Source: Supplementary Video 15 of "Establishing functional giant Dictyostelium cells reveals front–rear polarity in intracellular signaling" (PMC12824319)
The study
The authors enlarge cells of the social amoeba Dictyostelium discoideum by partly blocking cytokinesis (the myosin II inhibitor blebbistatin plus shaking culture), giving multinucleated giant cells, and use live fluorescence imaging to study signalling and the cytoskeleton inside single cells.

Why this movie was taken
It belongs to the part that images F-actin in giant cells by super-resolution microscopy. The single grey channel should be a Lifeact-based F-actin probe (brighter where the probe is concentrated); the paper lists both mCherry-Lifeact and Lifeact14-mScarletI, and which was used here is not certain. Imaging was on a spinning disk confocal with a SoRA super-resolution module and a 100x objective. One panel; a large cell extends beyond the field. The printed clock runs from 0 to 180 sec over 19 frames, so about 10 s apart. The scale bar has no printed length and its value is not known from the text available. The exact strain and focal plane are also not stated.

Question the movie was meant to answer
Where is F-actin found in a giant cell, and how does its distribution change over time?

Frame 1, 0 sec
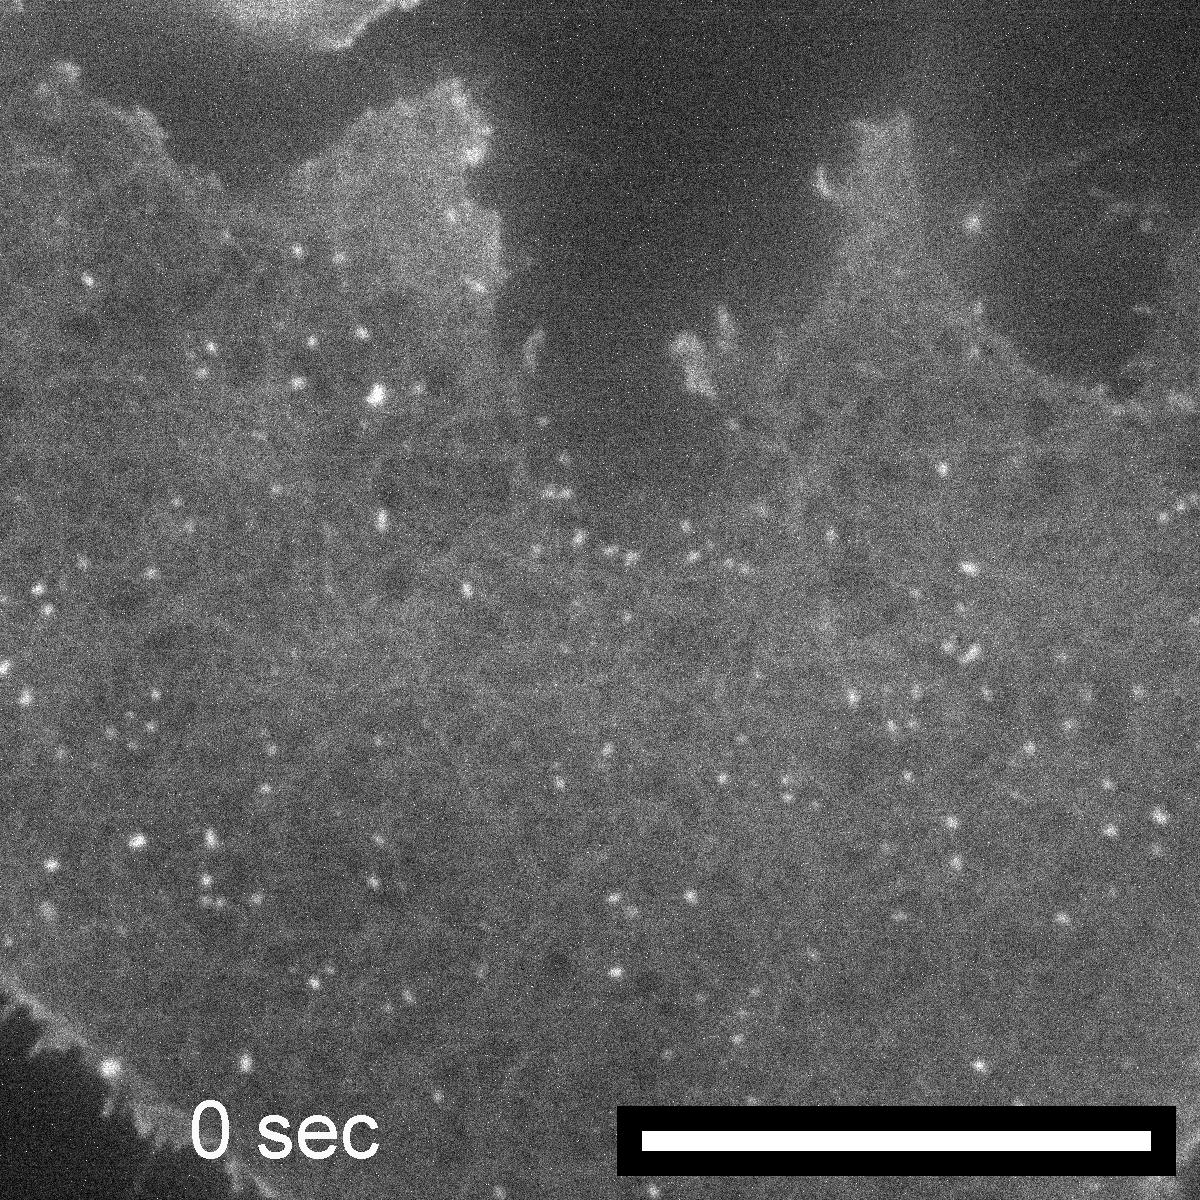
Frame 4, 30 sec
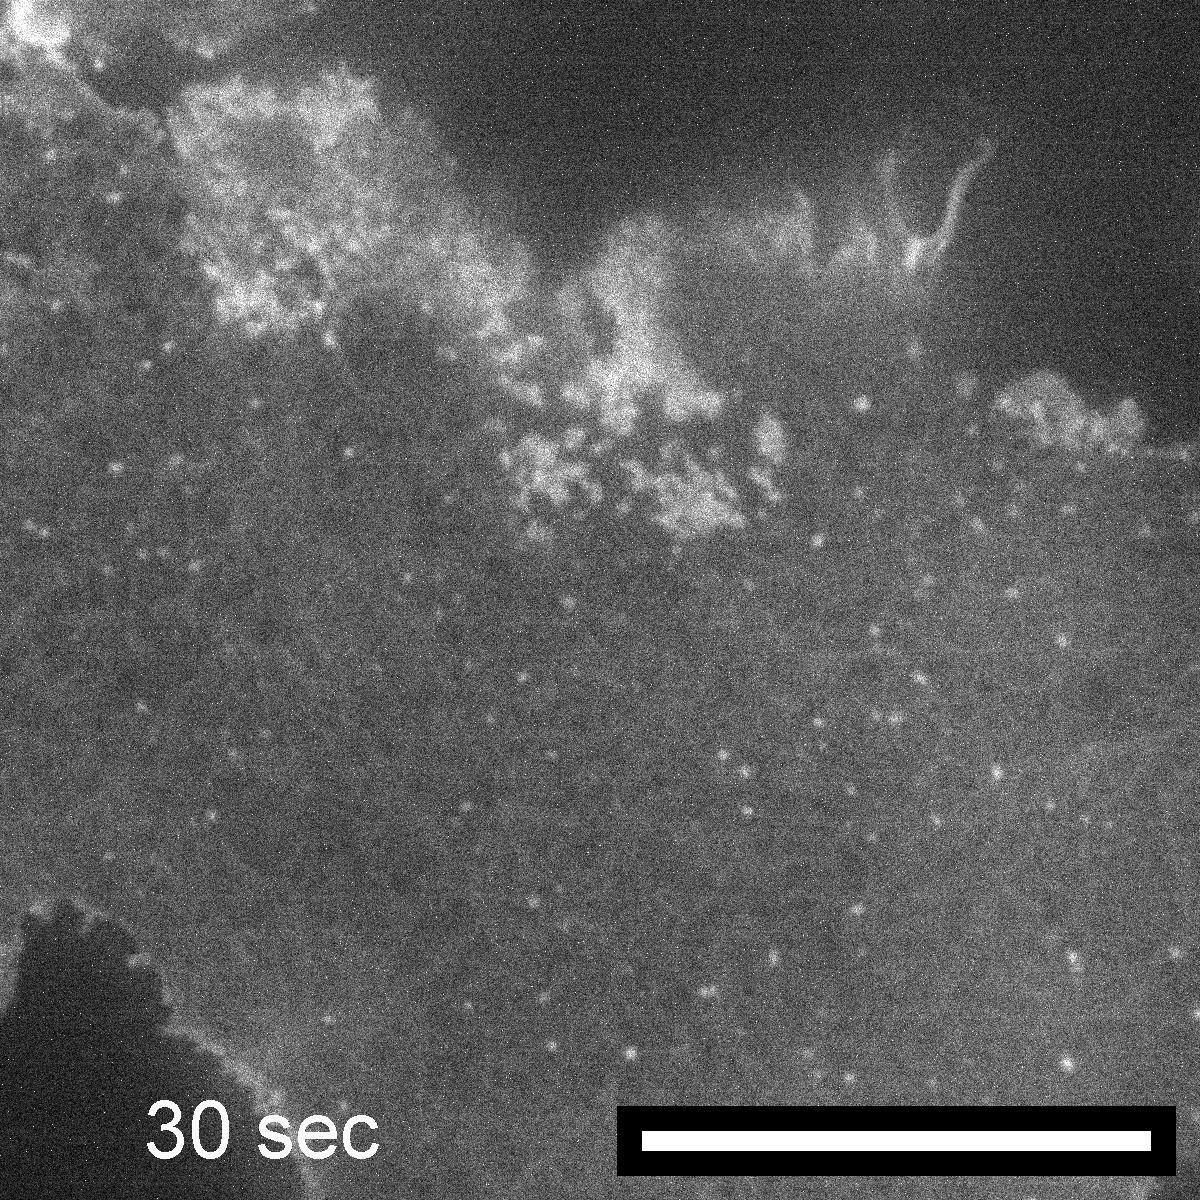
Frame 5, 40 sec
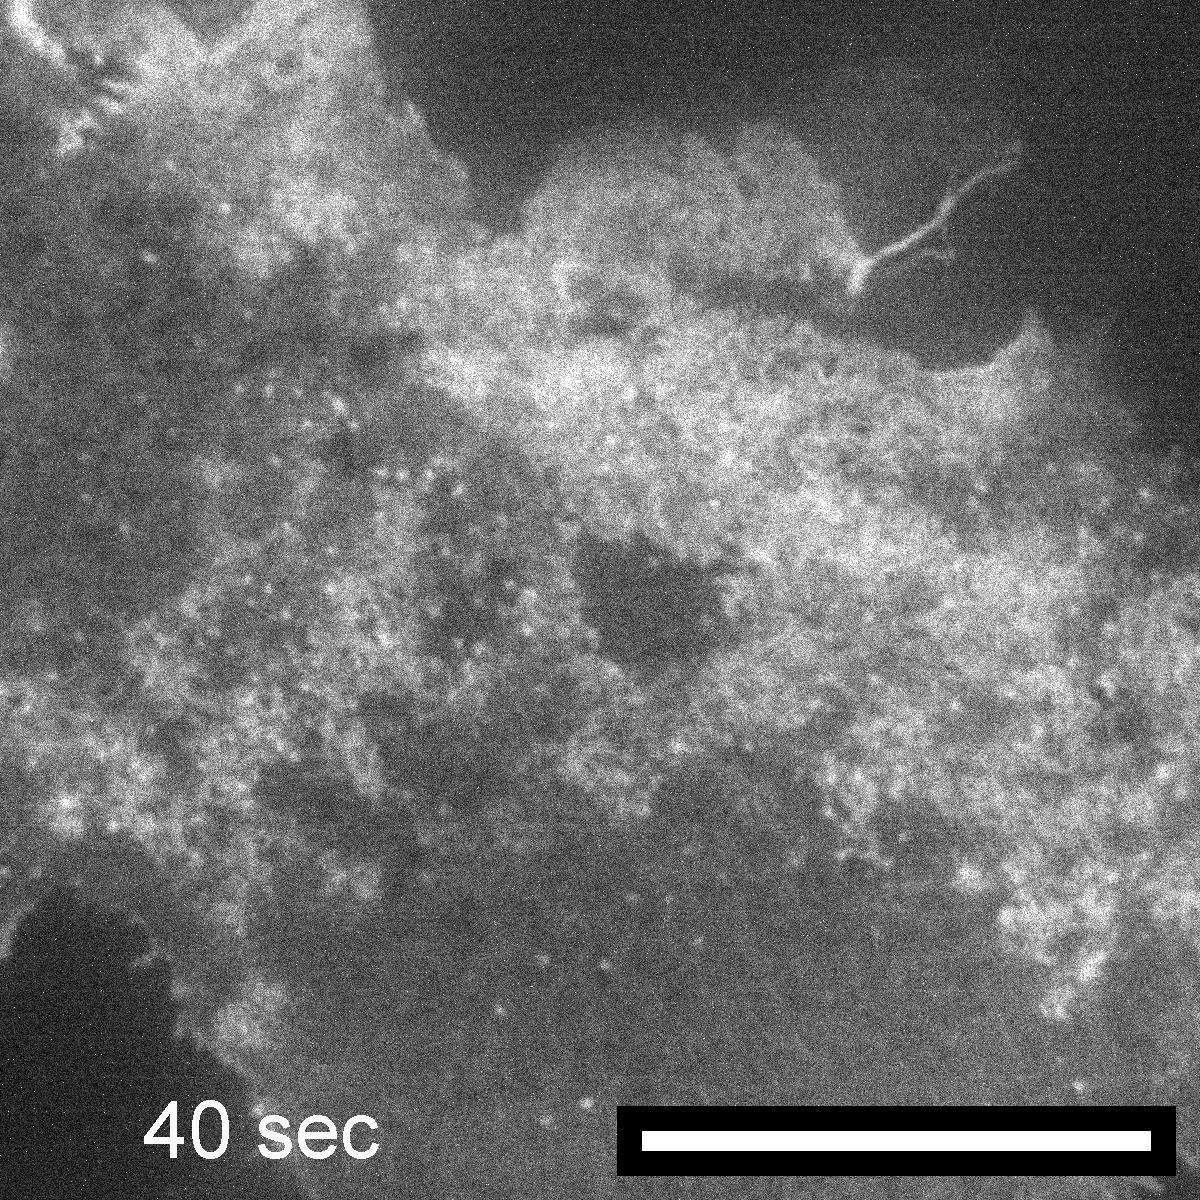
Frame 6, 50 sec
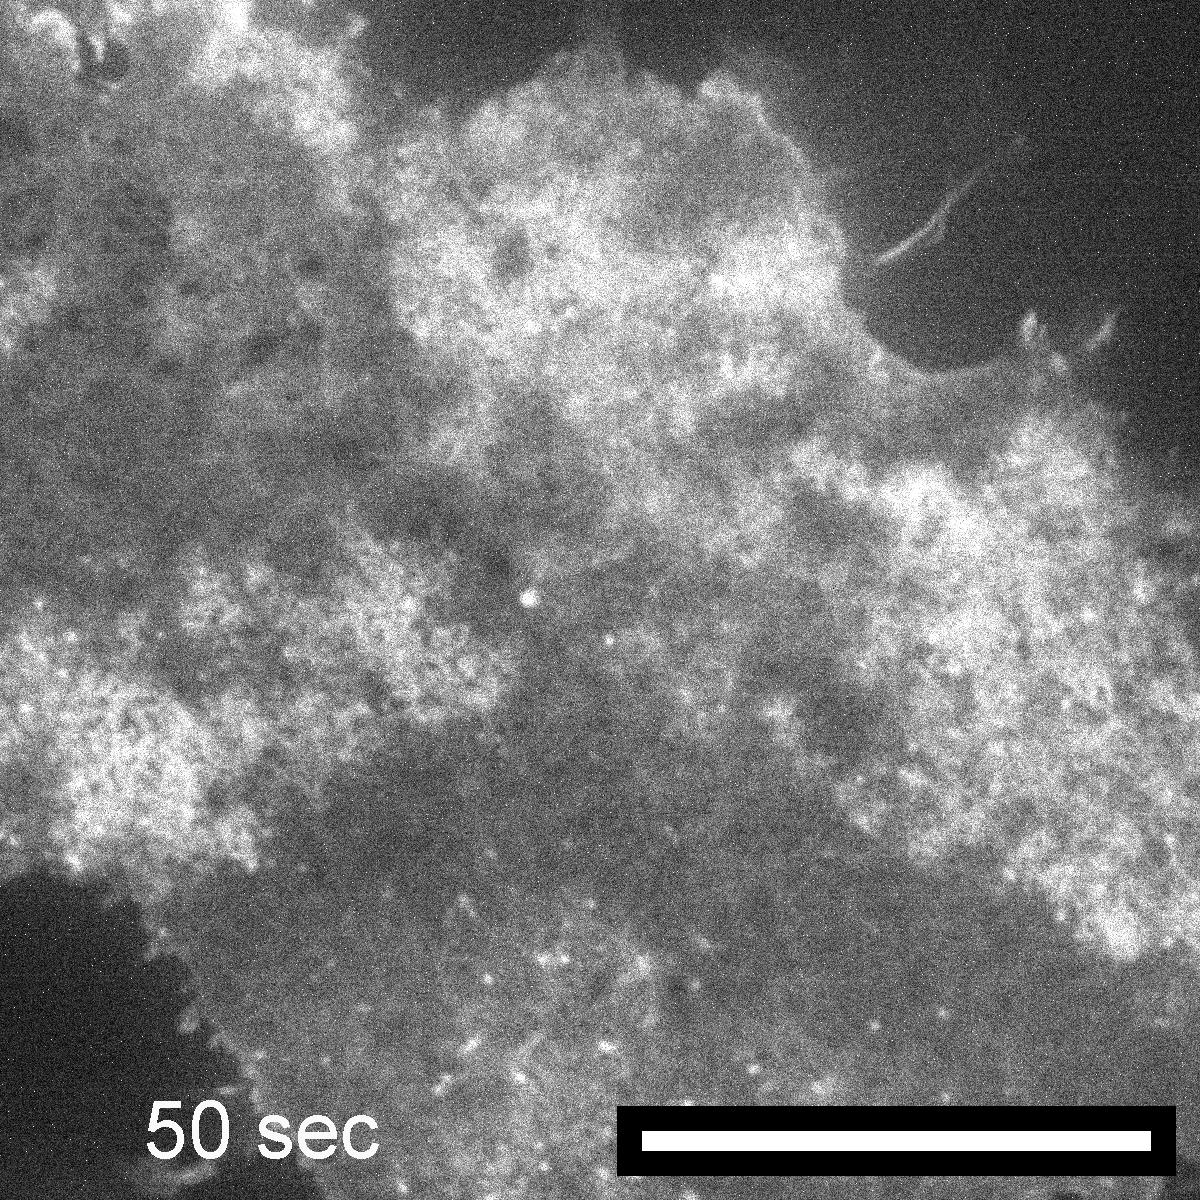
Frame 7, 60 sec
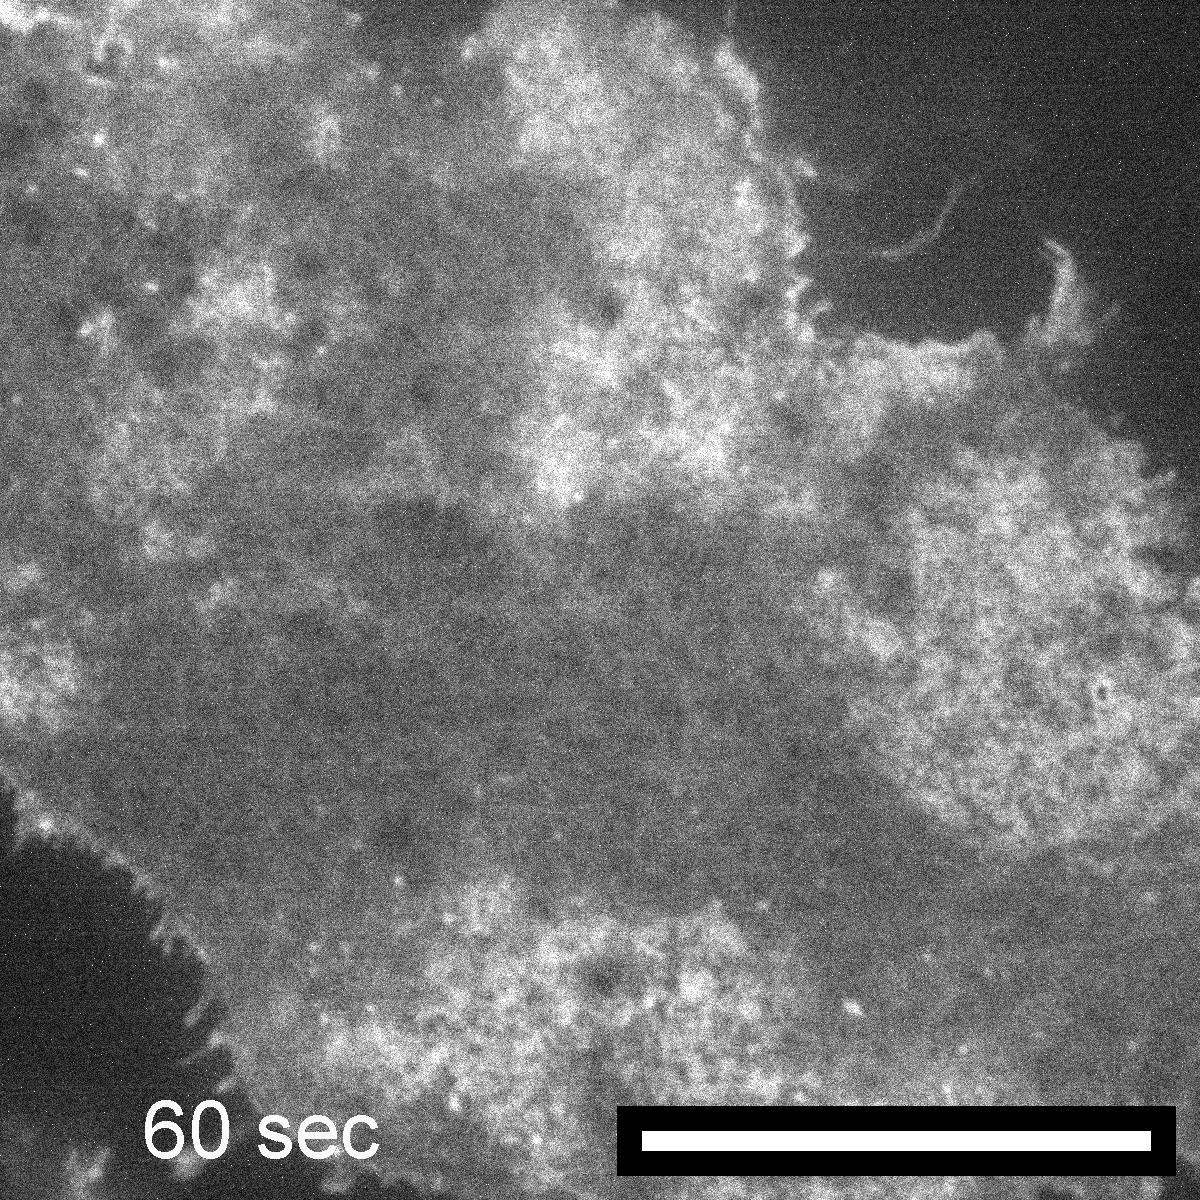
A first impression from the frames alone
Near-simultaneous F-actin pads at separate margin sites precede the large ventral ignition. Seen: at 20 sec a spiked, rounded F-actin pad fills part of the main bay while another pad appears in a separate indentation. By 30 sec a further patch lies at the margin beyond the bay, lacy clusters have formed near the bay, and at 40 sec meshwork covers about half of the visible ventral face. The notes treat the touchdown as one bay closing. Inference: pads this far apart appearing within about 10 sec suggest a cell-wide trigger (global Ras/PI3K excitability, a drop in tension, or the dorsal cell settling) acting before the sheet. Contact at one site spreading outward is less likely. A plane shift revealing several overhangs at once is the main alternative.

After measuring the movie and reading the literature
Actin pads at separate edges precede sheet
In one giant amoeba, filmed once, actin-rich pads appear at two or more separate places along its upper edge within about ten seconds, and twenty seconds later an actin network covers almost half the visible underside; what triggers this was not tested.

Two limits come first. No signalling, membrane or z channel exists for this cell, so a cell-wide trigger cannot be tested. And the order claimed, margin pads then sheet, is one event in one cell; it did not recur in the one other assessable sheet onset, in Video 14, which grows from inner ventral seeds.

What is seen: between 10 and 20 s a 23 um2 pad fills part of the main bay and a 10 um2 pad fills a separate indentation 19 um away. A sliver beside the first and a top-left patch brighten too, but the sliver may be the same contact and the patch may belong partly to another cell. At 30 s a pad lies on the right flank and lacy patches inside the bay; at 40 s meshwork covers 46% of the field. Small bright fragments were already in the bay at 0 and 10 s and on the flank at 10 s.

A focus jump is unlikely. Puncta width and lower cortex stay steady and drift is at most 2 px, although puncta counts and amplitude fall somewhat. The gaps brighten while open background falls, as expected if overhanging membrane reaches the glass.

Is the timing more than chance? The count says little: 3 new margin patches at 20 s, but 2 in five other of 18 intervals. Only their area stands out. The stronger result concerns the sheet: from 30 to 40 s, 25-40% of new area arises over 5 um from earlier bright actin and the field edge, at four thresholds. Large intervals in Video 14 give 0-14%. Ordinary contiguous spread from the bay is therefore unlikely, but the lower cortex lags to 50-70 s, so ignition is not simultaneous.

Fig. 7 and Video 13 show a Ca2+ rise, then actin crossing 44-60 um at roughly 2-3 um/s. Such a sweep, seen every 10 s, could give much of this pattern. I infer a shared signal at about 60%, with a fast sweep more likely than a simultaneous trigger; chance touchdowns remain at about 20%.

The paper prints the sequence in Supplementary Fig. 15b without the 10 s frame and does not describe pads or order. Nearest in print, PMC6413885, reports synchronized, merging waves in giant cells after PIP2 loss. What is left is a margin-first order, seen once.

Deciding test: 1 s z-stacks with a Ca2+ or PIP3 sensor. Sensor rise before all pads supports a shared signal; ordered onsets support a sweep; pads unrelated to sheets over many events support chance.

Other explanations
1. Fast directional sweep from the upper margin: about 35%, raised after opening Fig. 7. It is one form of a shared signal. For: mean onset moves down the field (8.3, 13.4, 23.7 um at 20, 30, 40 s), and the paper's actin wave is fast enough. Against: R2 0.19.
2. Independent local touchdowns whose timing coincides by chance, followed by an unrelated ventral wave: about 20%. For: two or more new margin patches occur in 6 of 18 intervals; bay fragments pre-exist; Video 14 has a sheet without prior pads. Against: largest total pad area just before the largest sheet, but this is a single coincidence.
3. One bay contact spreading by ordinary contiguous waves: about 10%. For: earliest fragment and lacy patches at the bay. Against: indentation pad 19 um away in the same frame; 25-40% non-contiguous ignition.
4. Dorsal body settling or a tension drop as the primary cause: about 7%. The bay floor has intermediate haze that rises, as overhang reaching glass would; no z data.
5. Focus shift: about 3%. Steady puncta width, lower cortex and 2 px or less shift speak against; falling puncta counts and amplitude speak weakly for.

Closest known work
PMC6413885 (opened, passages), nearest: giant fused Dictyostelium; lowering PIP2 lowers the threshold and wave triggering synchronizes and merges. Same: many sites firing and merging over a giant ventral face. Differs: induced, about 10 min later, no margin-first order.
PMC12824319 (source, opened): fast front-to-rear actin wave after Ca2+ in giant cells. Differs: no edge pads described.
PMC4758609 (opened, passages): peripheral actin foci synchronize on Gbeta loss; foci often arise from aborted pseudopods on the substrate. Differs: normal-sized, perturbed.
PMC3547869 (opened, passages): starved cells periodically and synchronously approach the substrate. Differs: passages show no actin imaging.
PMC7425996 (opened, passages): adhesion stimulates Scar/WAVE phosphorylation.
PMC8942472 (opened, passages): protrusions go with waves near the perimeter of giant cells. PMC2851664 (opened, passages): ventral waves and clathrin actin patches.
Not opened: Gerhardt 2014 and Lange 2016, giant or oversized cells, seen only in a reference list.
Left as new: only the margin-first order in one unperturbed event.

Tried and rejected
Plane fit as proof of a sweep: R2 0.19. First jump test let puncta count as prior actin; replaced and rerun over thresholds in both movies. In the 10-20 s interval it is threshold-dependent, so not used for the pads. Count of simultaneous margin patches as evidence for a trigger: 3 at 20 s against 2 in five other intervals, so dropped. Top-left patch as a second cell (outside trigger): the gap fills by 40 s with continuous mesh, so identity is open. Lower-left phase correlation of -53 px spurious. Video 14 value at 240 s followed failed segmentation and was dropped. A search on oversized cells was refused, limit reached.

